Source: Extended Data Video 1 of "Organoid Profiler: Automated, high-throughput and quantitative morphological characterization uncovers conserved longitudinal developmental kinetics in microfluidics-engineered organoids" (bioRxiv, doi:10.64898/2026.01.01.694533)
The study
The authors dissociate lung tissue from 6–8-week-old male BALB/c mice, encapsulate the single cells in Matrigel droplets with a microfluidic device, and culture the resulting organoids in 96-well plates. They follow organoid shape and growth over days and compare these with viability, gene expression and cell composition.

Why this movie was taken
It accompanies the RNA-seq part of the study as a live view of organoids at Day 7 of culture. The caption says only "microfluidics-engineered organoids"; that they are lung is inferred from the text. It is unlabelled time-lapse microscopy, apparently transmitted light, with no fluorescent marker. No drug or other treatment is mentioned. The file opens with a text card; the last frame shows a 2 × 2 layout, apparently a different organoid in each panel. Black arrows mark regions of interest, which the authors call alveolar structures. A label reads "Speed: 3x". No clock or scale bar is visible in the frames supplied, and frame interval and pixel size are not stated.

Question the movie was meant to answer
How do the arrowed structures and the rest of each organoid behave over the recording, and is it alike in all four panels?

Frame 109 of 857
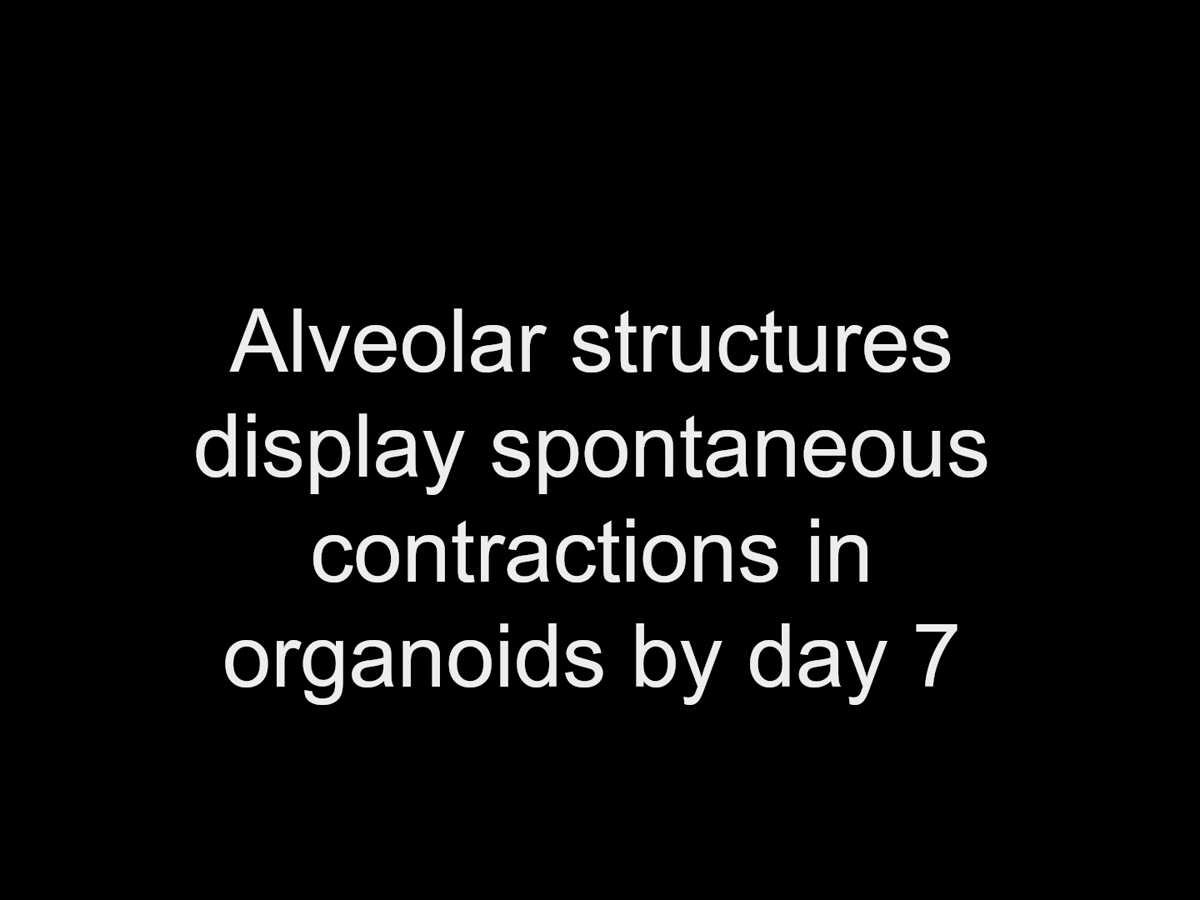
The system is a lung organoid rebuilt from single adult mouse lung cells, which probably include alveolar and airway epithelium, fibroblasts, endothelium, immune cells and some muscle. Matrigel supplies a laminin-rich matrix in which, in other lung cultures, type 2 alveolar cells divide, make surfactant and can give rise to flat type 1 cells around a fluid-filled lumen, supported by mesenchymal cells.

In the living lung, alveoli do not pump: the diaphragm and chest wall stretch them, and elastic fibres and surface tension drive recoil. Any rhythmic shortening in a dish must therefore come from the cells themselves. Smooth muscle or myofibroblasts could pull through calcium-triggered actomyosin. Cardiomyocytes, which sleeve the pulmonary veins in mice, could survive dissociation and beat quickly. Cilia could stir luminal fluid without contracting the wall, and a leaking, refilling lumen would swell and collapse slowly. Rhythm, speed and whether the wall moves inward together should help separate these.

No organoid is visible yet. The title card states the authors' claim, that alveolar structures contract spontaneously by day 7, so the organoids' resting shape and activity remain unknown. The word "alveolar" is also theirs, since no marker here identifies cell type.

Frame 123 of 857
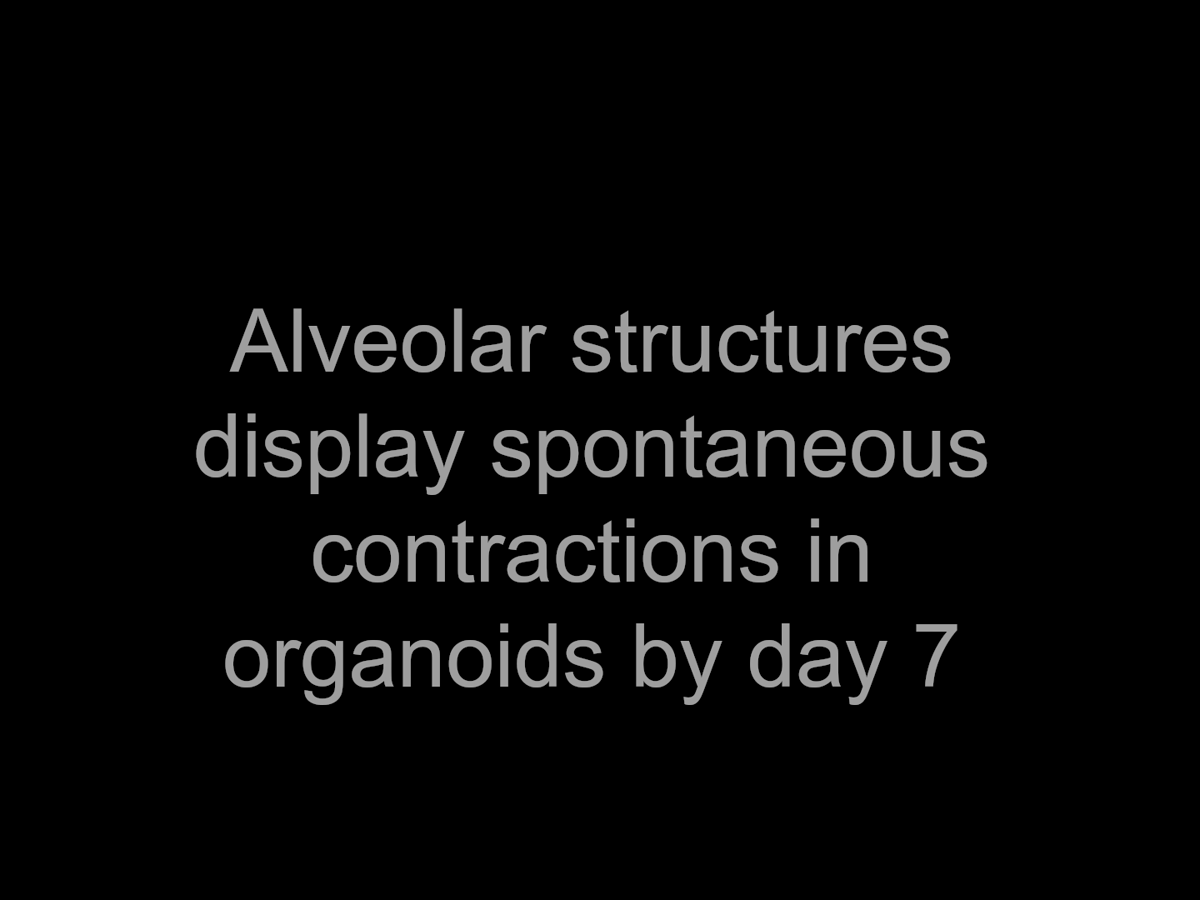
The organoids have still not come into view. Only the title card is fading, so this interval says nothing about whether their walls are contracting or at rest.

The card's word "spontaneous" does sharpen what to look for, because it implies that the cells trigger themselves without an added agonist. In other work, fetal mouse airway smooth muscle contracts in spontaneous, slow peristaltic waves, whereas in adult mouse lung slices it mostly stays relaxed until an agonist such as methacholine raises its calcium. Pulmonary-vein cardiomyocytes can fire on their own. If these adult-derived organoids do twitch unprompted, then either surviving cardiomyocytes or muscle-like cells that have regained a more immature, self-exciting state would be reasonable guesses. Nothing here yet favours one over the other.

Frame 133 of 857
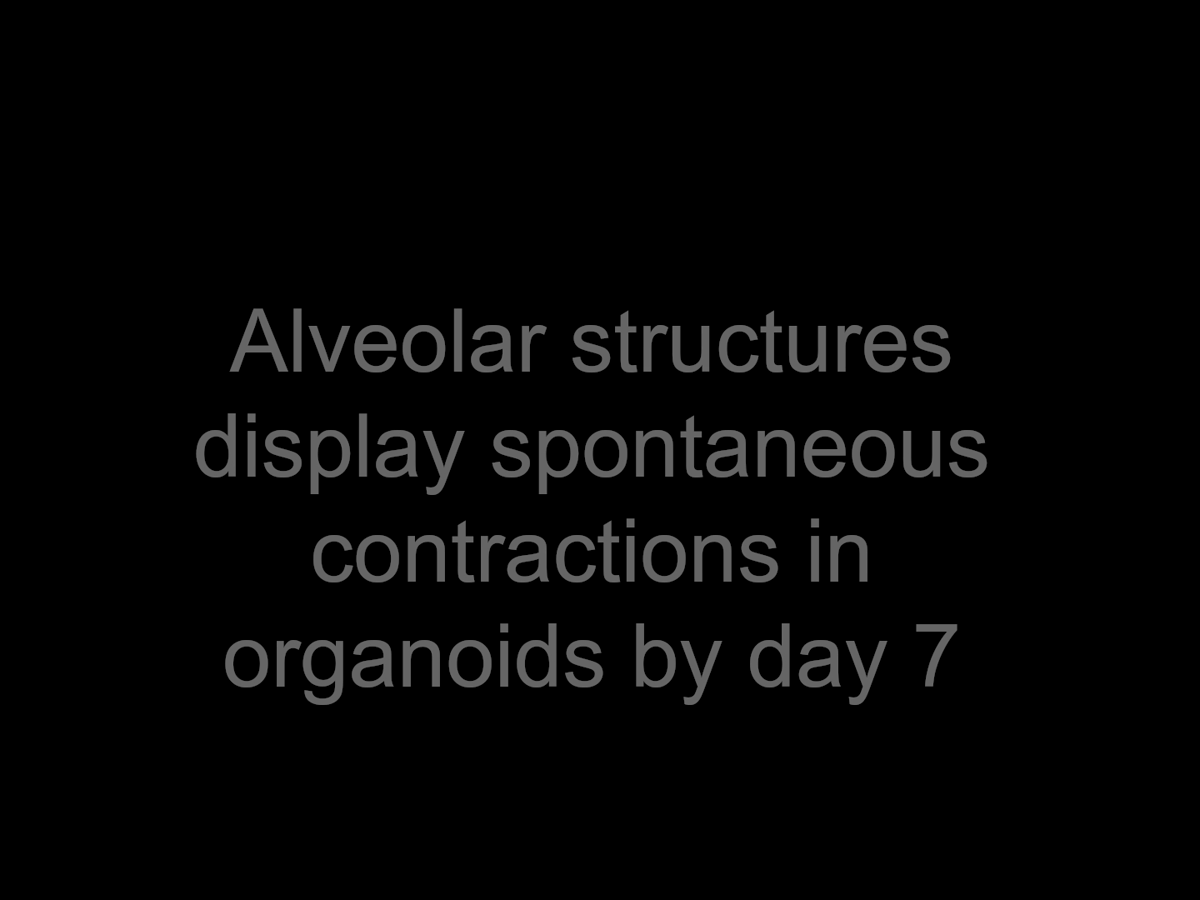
The organoids are still hidden behind the fading title card, so this interval shows nothing about their activity and leaves both the muscle-like and the cardiomyocyte explanations open.

The card's other qualifier, "by day 7", bears on how single cells could come to move a shared wall. Dissociation cuts the cadherin junctions, matrix attachments and gap junctions that let neighbouring cells pull together. In other cultures, dissociated cardiomyocytes resume beating within a day or so and fall into step over the following days as connexin channels link them electrically. A week would therefore probably be long enough for contractile cells here to rejoin and tug on an epithelial sac. If so, coupled cells should shorten together within one organoid, while separate organoids, having no electrical connection, should each keep their own rhythm.

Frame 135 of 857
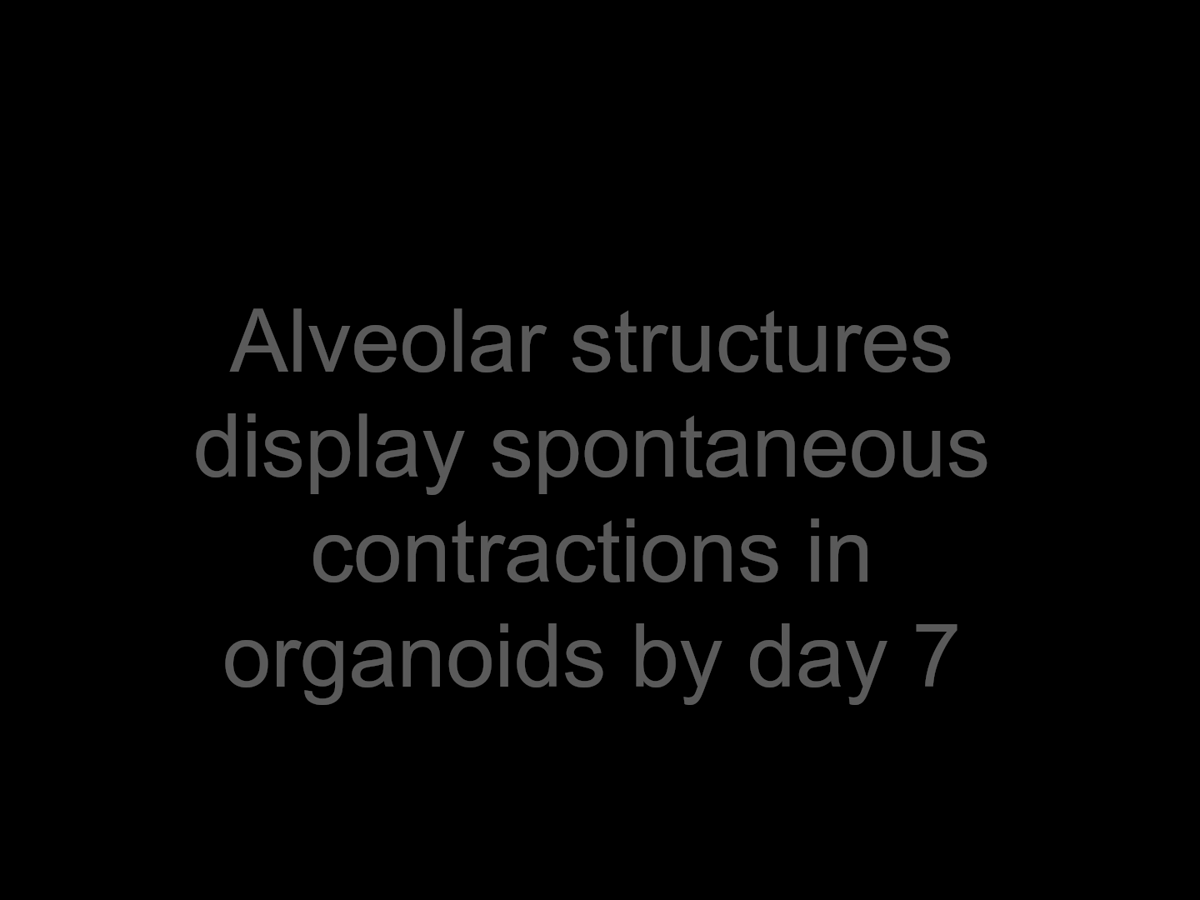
The organoids remain out of view behind the fading title card, so these two frames tell us nothing about their contraction and leave every earlier explanation standing.

One point is worth holding ready for when they appear. Even if an arrowed sac moves, its own epithelium need not be the motor. Alveolar epithelial cells lack the sarcomeres or dense contractile apparatus of muscle, so a few muscle-like cells or cardiomyocytes nearby could drag the sac passively through shared junctions and matrix. In that case, tissue would move most beside the contractile cells and progressively less farther away, and the sac would probably shift or deform toward one side. A sac wrapped in contractile cells would instead narrow from all around, squeezing its lumen.

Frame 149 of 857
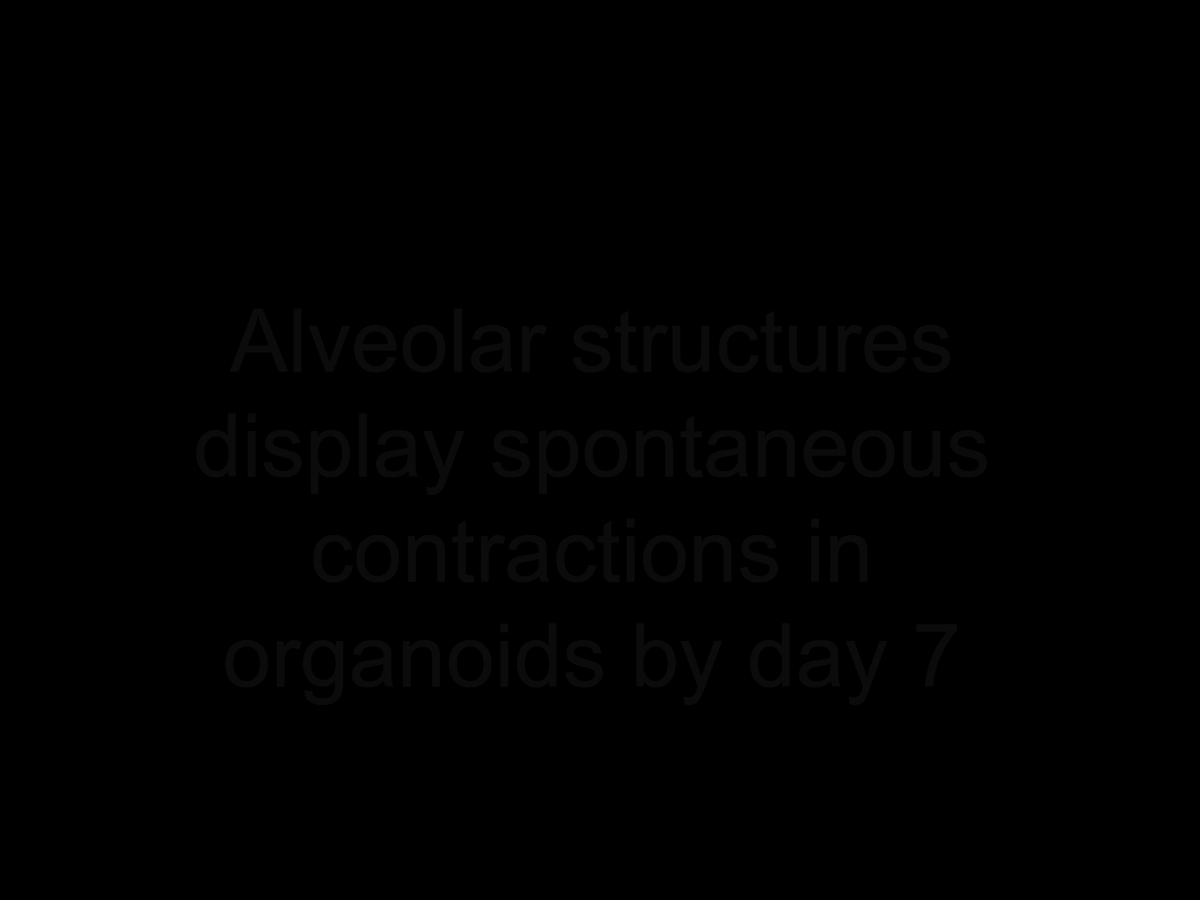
The organoids are still out of view, with only the last trace of the title card left, so their walls could be contracting or at rest and no explanation gains or loses support.

One earlier expectation needs tightening: I said a sac wrapped in contractile cells would narrow from all around, but a sealed, liquid-filled sac cannot lose much volume within a quick twitch, because water is nearly incompressible and crosses epithelium slowly. Such a sac would more likely shorten along one axis and bulge along another. True narrowing in every direction would suggest that fluid escapes into a connected lumen or through a leak. Between contractions, muscle-like cells can only stop pulling, so the stretched wall and the soft, elastic Matrigel would probably have to restore the resting shape.

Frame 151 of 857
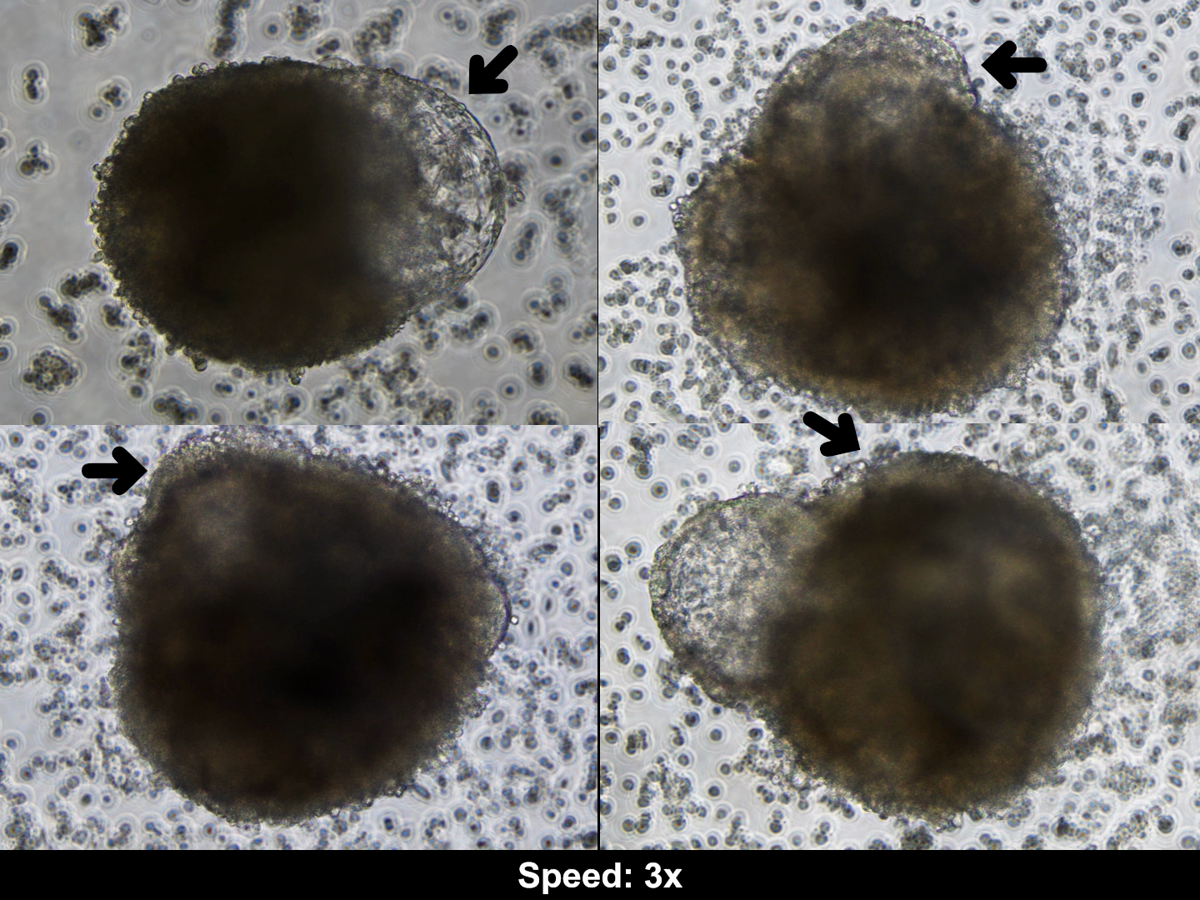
The organoids come into view as compact tissue masses, and at least three have also raised a thinner dome on one side. The bodies are so opaque that they must be many cells thick, and their cores may be short of oxygen. The domes transmit light, as thin walls around a fluid-filled space would. In other lung cultures, epithelium inflates such lumens by pumping ions that draw water in, so that is the likeliest origin here, though loosely packed tissue could look similar. One dome contains crossing streaks, possibly elongated stromal or muscle-like cells.

The arrows do not all mark clear sacs: one points to a faintly paler shoulder, another to where a dome meets the dense body. My sac-based mechanics therefore may not apply to all four. I also relied on surrounding Matrigel for recoil, but no gel is evident outside the organoids, so the tissue itself may supply it. Loose rounded cells nearby may have been shed or never incorporated. One view cannot yet show contraction.

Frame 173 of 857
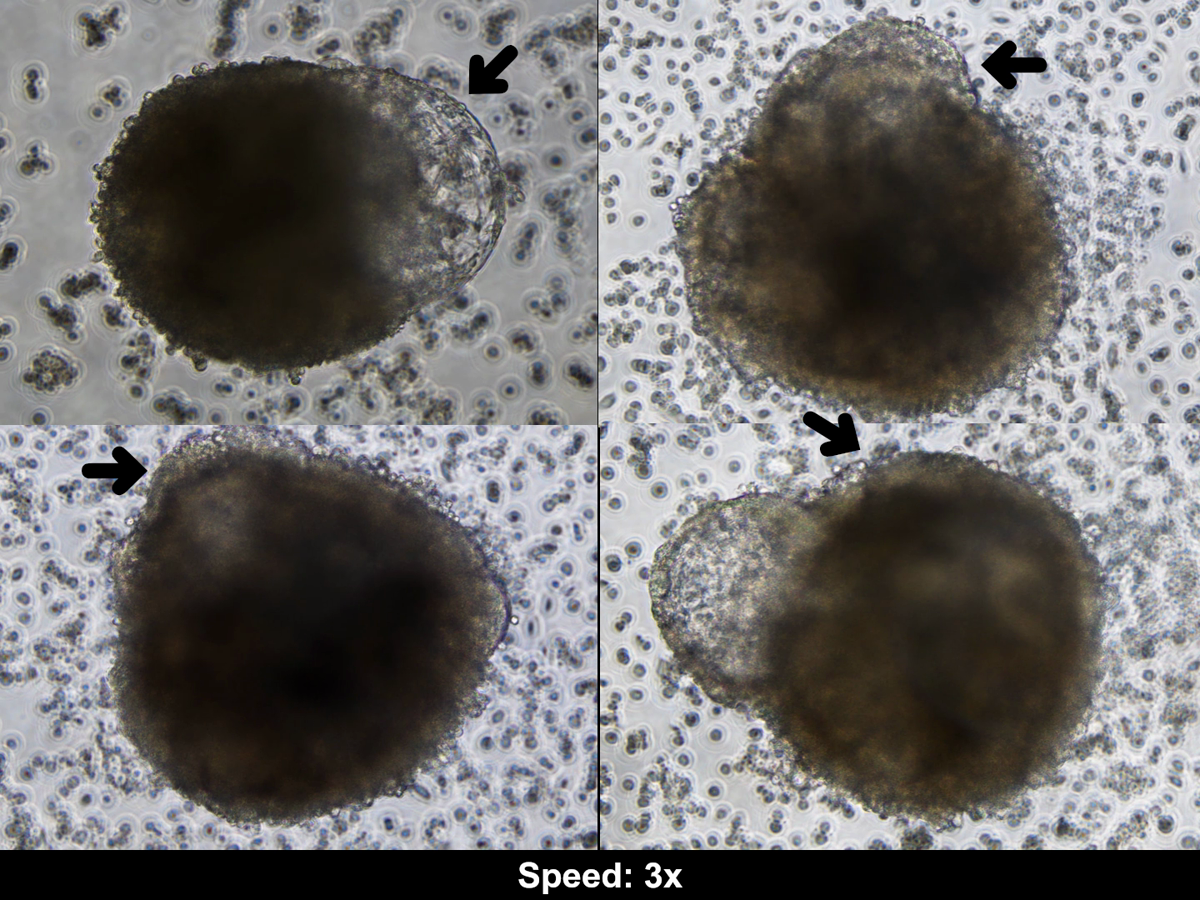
The most opaque organoid relaxes. It comes into view with its arrowed shoulder already pulled along the rim, and near the end of this interval the shoulder and the crown beside it spring back by about a tenth of a loose cell's width. The detached cells around it do not move, so cells inside the organoid must have let go. The recoil is strongest at the arrow and fades to nothing across the dense body and at the opposite cap, as expected if a small contractile group under the shoulder drags its neighbours through shared junctions and matrix.

The other three organoids are still, and the streaks in the clearest dome hold their spacing.

The organoids appear as a new image only about every ten frames. If "3x" means three times real time and playback is near 30 frames per second, that is one look per second, so a quick twitch would appear as a single displaced image. Muscle-like cells, surviving cardiomyocytes or new skeletal muscle cells could each be the motor.

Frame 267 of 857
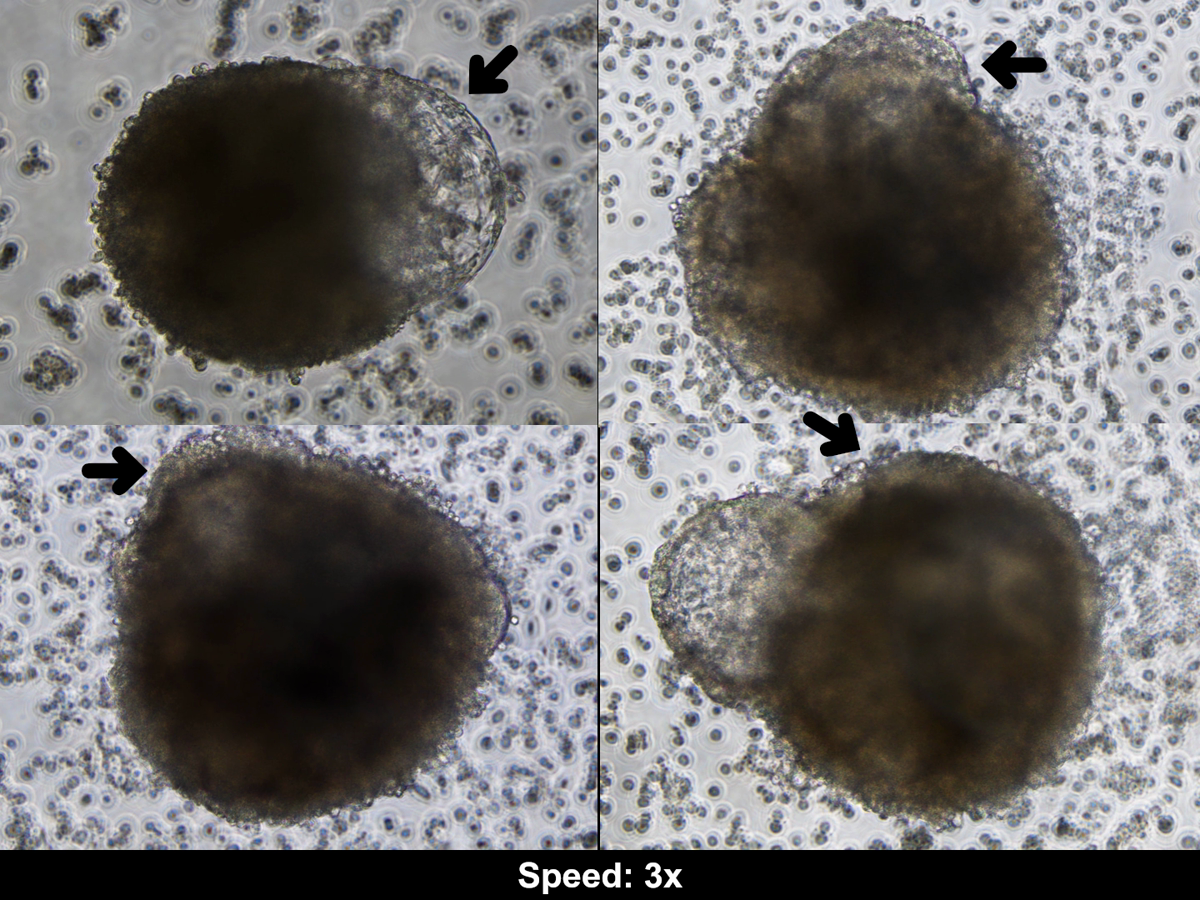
The organoid with the broad cap contracts at its arrowed flank, twice. Each time the flank jerks inward toward the dense body by about a tenth of a loose cell's width, drags the rest of the cap with it, and is back in place in the next image. The two pulls are four images apart, about four seconds if the timing assumptions hold. The detached cells do not move, so neither stage drift nor focus explains it.

The organoid with the dome-body cleft twitches once between these pulls: tissue at its arrowed border slides along the rim and draws the dome slightly toward the body. The streaks in the clearest dome shift faintly, and the most opaque organoid stays still.

Shortening and full release within about one image fits striated muscle, cardiac or skeletal, better than the slow airway muscle waves of fetal lung. The authors report that embryonic skeletal myosins rise and smooth muscle markers fall in these organoids, which points the same way, but no marker here shows which cell pulls. The separate timing suggests that each organoid has its own trigger.

